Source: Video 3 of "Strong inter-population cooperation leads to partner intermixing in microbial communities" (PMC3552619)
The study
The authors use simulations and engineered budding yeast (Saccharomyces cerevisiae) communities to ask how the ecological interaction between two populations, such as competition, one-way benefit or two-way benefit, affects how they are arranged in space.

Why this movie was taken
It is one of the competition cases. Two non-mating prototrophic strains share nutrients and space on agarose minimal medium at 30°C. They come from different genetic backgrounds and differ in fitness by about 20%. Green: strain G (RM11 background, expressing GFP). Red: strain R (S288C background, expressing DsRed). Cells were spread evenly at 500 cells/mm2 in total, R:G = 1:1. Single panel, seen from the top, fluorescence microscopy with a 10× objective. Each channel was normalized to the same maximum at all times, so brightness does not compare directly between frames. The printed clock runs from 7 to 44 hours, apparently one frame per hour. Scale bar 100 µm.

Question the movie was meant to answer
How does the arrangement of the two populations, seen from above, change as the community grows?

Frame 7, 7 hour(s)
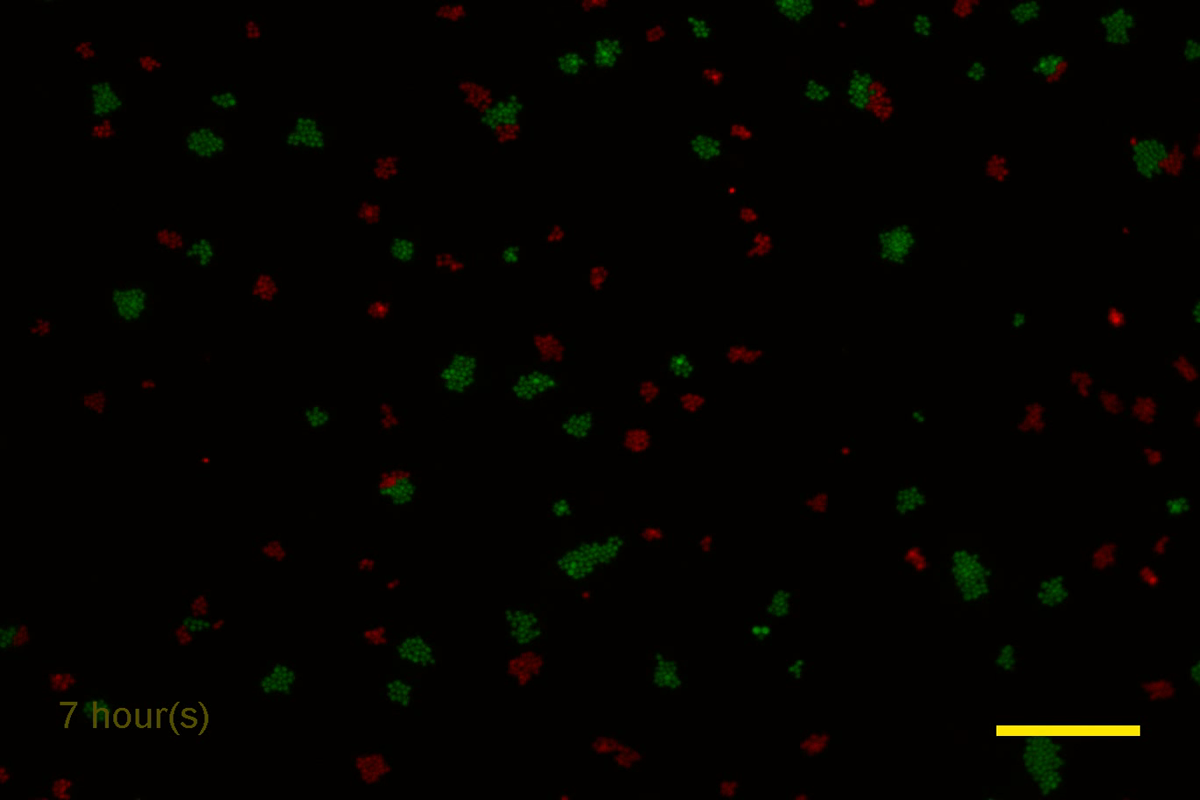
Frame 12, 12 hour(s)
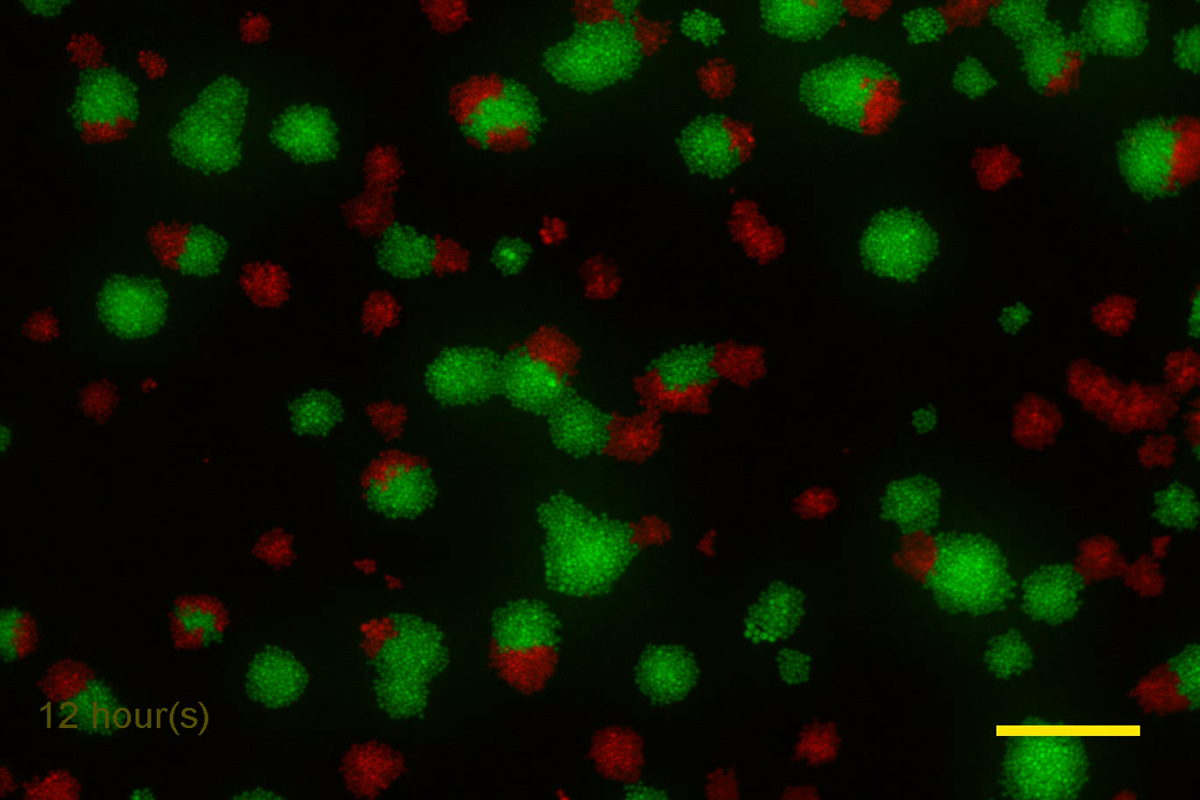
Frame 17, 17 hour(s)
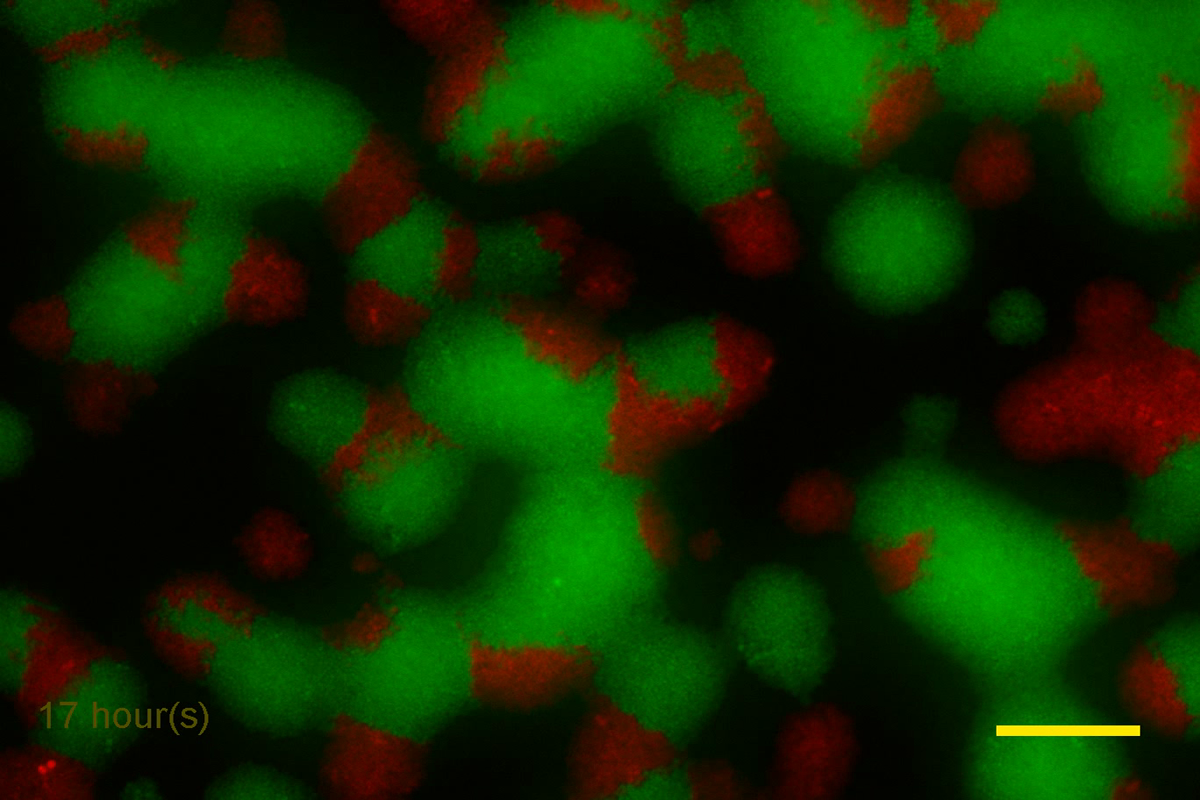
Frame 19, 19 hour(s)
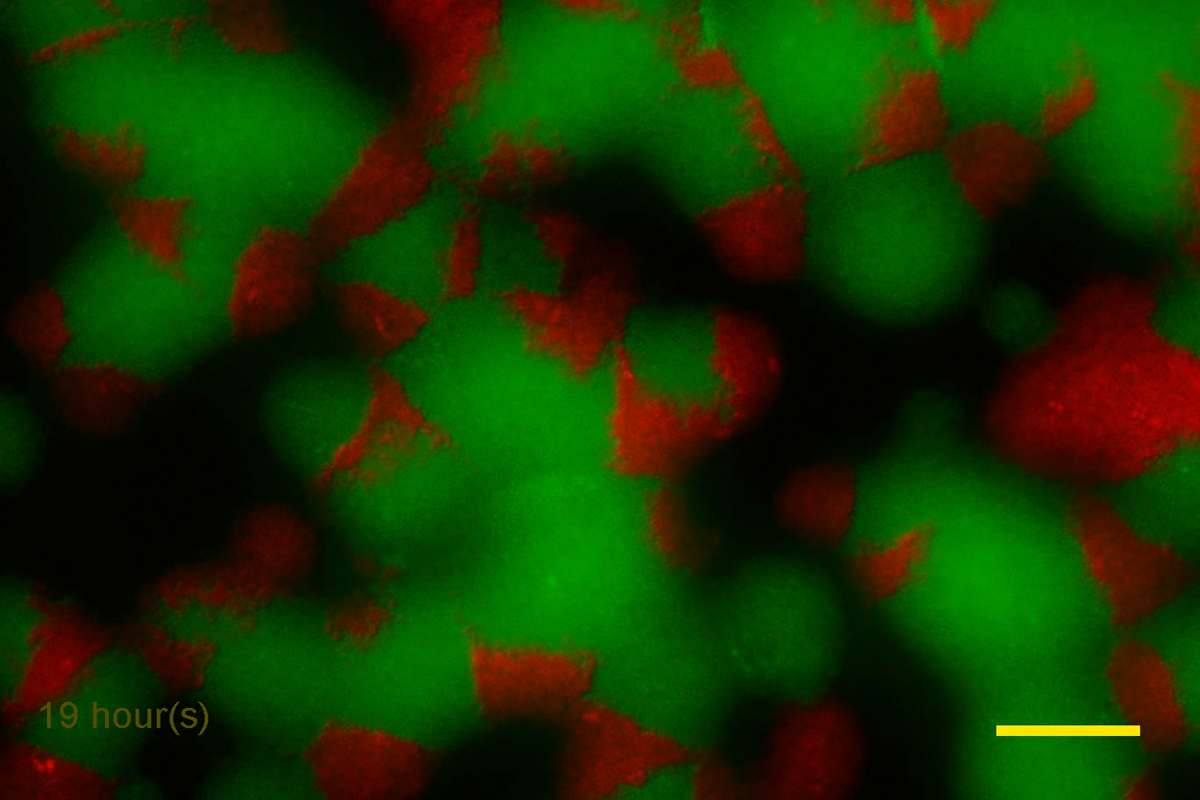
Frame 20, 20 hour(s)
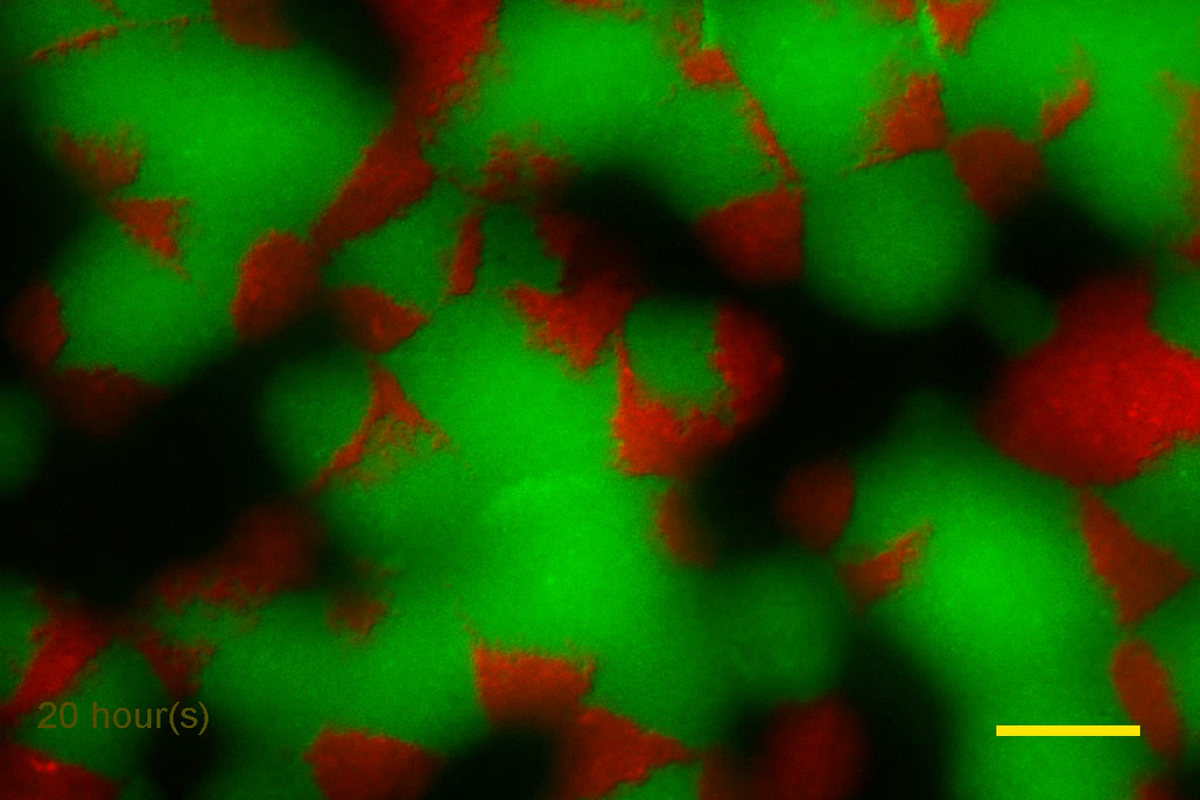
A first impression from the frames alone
Border texture appears to record when the two strains met: early contacts stay serrated or feathered, late contacts form smooth seams. In the frames, the R triangle's border with the G partner it already touched at 7 hours is ragged and fades gradually into G. The same triangle's border with the isolated G colony, met only at about 18–19 hours, is nearly straight and sharp. The rounded R colony that meets domed G mounds after about 19 hours also gets smooth concave sides, and the diamond looks more toothed beside its early G neighbours than along its gap-facing sides. Inference: flat colonies interleave cell by cell as they divide, whereas multilayer domes meet as whole pressing fronts. If so, the final pattern carries a readable history of contact age, and note 3's unexplained split between jagged and straight borders has a cause. The feathered side may also mark where G thinly overlies R.

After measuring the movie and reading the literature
Early-meeting yeast colonies get ragged borders, late-meeting smooth
In two movies of competing yeast, red and green colonies that touched while tiny usually had a more ragged border, up to about hour 24, than colonies that met hours later and larger, but the difference had largely faded from the top view by the end and its cause was not tested.

Nothing here tests the cause: colony height was not measured, no section through a dated border exists in what I opened, and single cells were not followed at borders. What follows is an association seen in two competition movies.

Some red and green microcolonies touch when only a few cells across; others meet hours later, when larger. I tracked them from hour 5 and dated each contact. At hour 18, 25 of 34 early borders (contact by hour 12) were rougher than the overall median and 16 of 18 late ones (from hour 15) were smoother; medians were 1.65 and 0.93 px. The equal-fitness movie gave 39 of 51 and 24 of 30, 1.92 and 0.99 px. The contrast holds for borders of similar length and, more weakly, with a smaller measuring window. Of the first reader's examples, the triangle (2.56 against 0.27 px at 19 h) and the rounded red colony fit; the diamond shows no clear pattern.

Blur is not a sufficient explanation: late borders are narrower in the same frame and a granularity control changes little. It does limit later frames, because a synthetic serration disappears under strong blur.

The reader's mechanism is only partly supported. In this movie early borders kept roughening after contact (15 of 20) while those made at 15-18 h did not (6 of 22). In the equal-fitness movie 23 of 35 early borders rose, but stricter measures lose significance (21 of 36; 13 of 23), and contacts at 11-14 h show no clear rise in either. Small flat colonies still spreading sideways would explain this, and the paper's single-colony series shows such a flat-to-upward switch. But contact time, size and later growth are entangled, and the two movies disagree on which matters.

The final top view is a poor archive. Correlations are about -0.26 at 30 h, and at 42 h absent here (-0.14) and weak in the other movie (-0.27). Edge width keeps a trace, but green gradually covers red in this movie, which could also feather edges.

The paper does not discuss border texture in the passages read, though Figure 2 shows both kinds. Its closest plot shows more intermixing at high founder density. It says sideways pushing stops when colonies meet; the early borders suggest, without proving, that this is approximate. Growth-roughened borders are known inside bacterial colonies. New here is only the per-border link to contact time. Founder pairs placed at set distances, with vertical sections, would settle it.

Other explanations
1. Blur or focus (tall mounds defocus late borders). About 15% as main cause. Against: in the same frame late borders are narrower, and the granularity control changes little. For: synthetic blur erases teeth; it confounds comparison at equal age (late cohorts measured at edge width 14-21 px, early at 6-9 px) and all frames after about 22 h.

2. Age alone. About 15%. For: early borders gain roughness in Video 3. Against: 15-18 h contacts do not gain it (6 of 22 and 14 of 32 rise); at equal age 5 h, Video 3 falls from 1.76 to 0.58 and Video 2 from 2.09 to 0.46 px across contact-time bins, with the blur caveat above.

3. Texture stamped at first contact and preserved to the end. About 5%. Against: Video 3 early borders roughen after contact, and measured roughness later falls in both movies. Early teeth could persist unseen below the top view.

4. G lying thinly over R makes the feathered side. Not exclusive. The Video 3 caption says G gradually covers R, so it may explain edge width there. Roughness also occurs in Video 2, with equal fitness. Untested without sections.

5. Small-colony edges are bumpier to begin with. About 5% as sole cause. Free-edge values fall with time, but early ones are inflated by curvature; at the same frame early borders exceed free edges.

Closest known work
Nearest: PMC3552619, the source (opened). Same: these movies; flat-then-upward growth; more intermixing when founders start very close. Differs: it measures intermixing of whole communities, not individual borders, and says sideways pushing stops on meeting. What is left as new: the per-border relation between roughness and contact time.

PMC6170782 (opened). E. coli lineage borders become fractal-like as growth warps and buckles them. Same: growth roughens a border. Differs: rod cells, borders within single colonies, adhesion as variable, no contact time.

PMC9122948 (opened). Founder position and density set segregation in B. subtilis biofilms. Same: early geometry maps to later pattern. Differs: no border texture in the passages read.

PMC13595988 (opened). Distance between colliding bacterial colonies controls plasmid transfer. Same: collision borders. Differs: no border roughness in the passages read.

Ten title-and-abstract searches returned no paper tying collision-border roughness to contact time. That is a limited search, not proof of absence.

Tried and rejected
Permanent record to the final frame: not supported in Video 3 (rho -0.14 at 42 h), weak in Video 2 (-0.27). Diamond toothing beside early neighbours: no clear age pattern. Focus as sole cause: not supported. Short borders or window size as sole cause: not supported for the fixed-frame contrast, but they weaken the continued-roughening result in Video 2. Separating clock time from colony size or growth: the movies disagree, unresolved. Pairs meeting inside an already joined clump were excluded from main figures; including them gives similar rho. One combined run gave no output and was redone in parts.

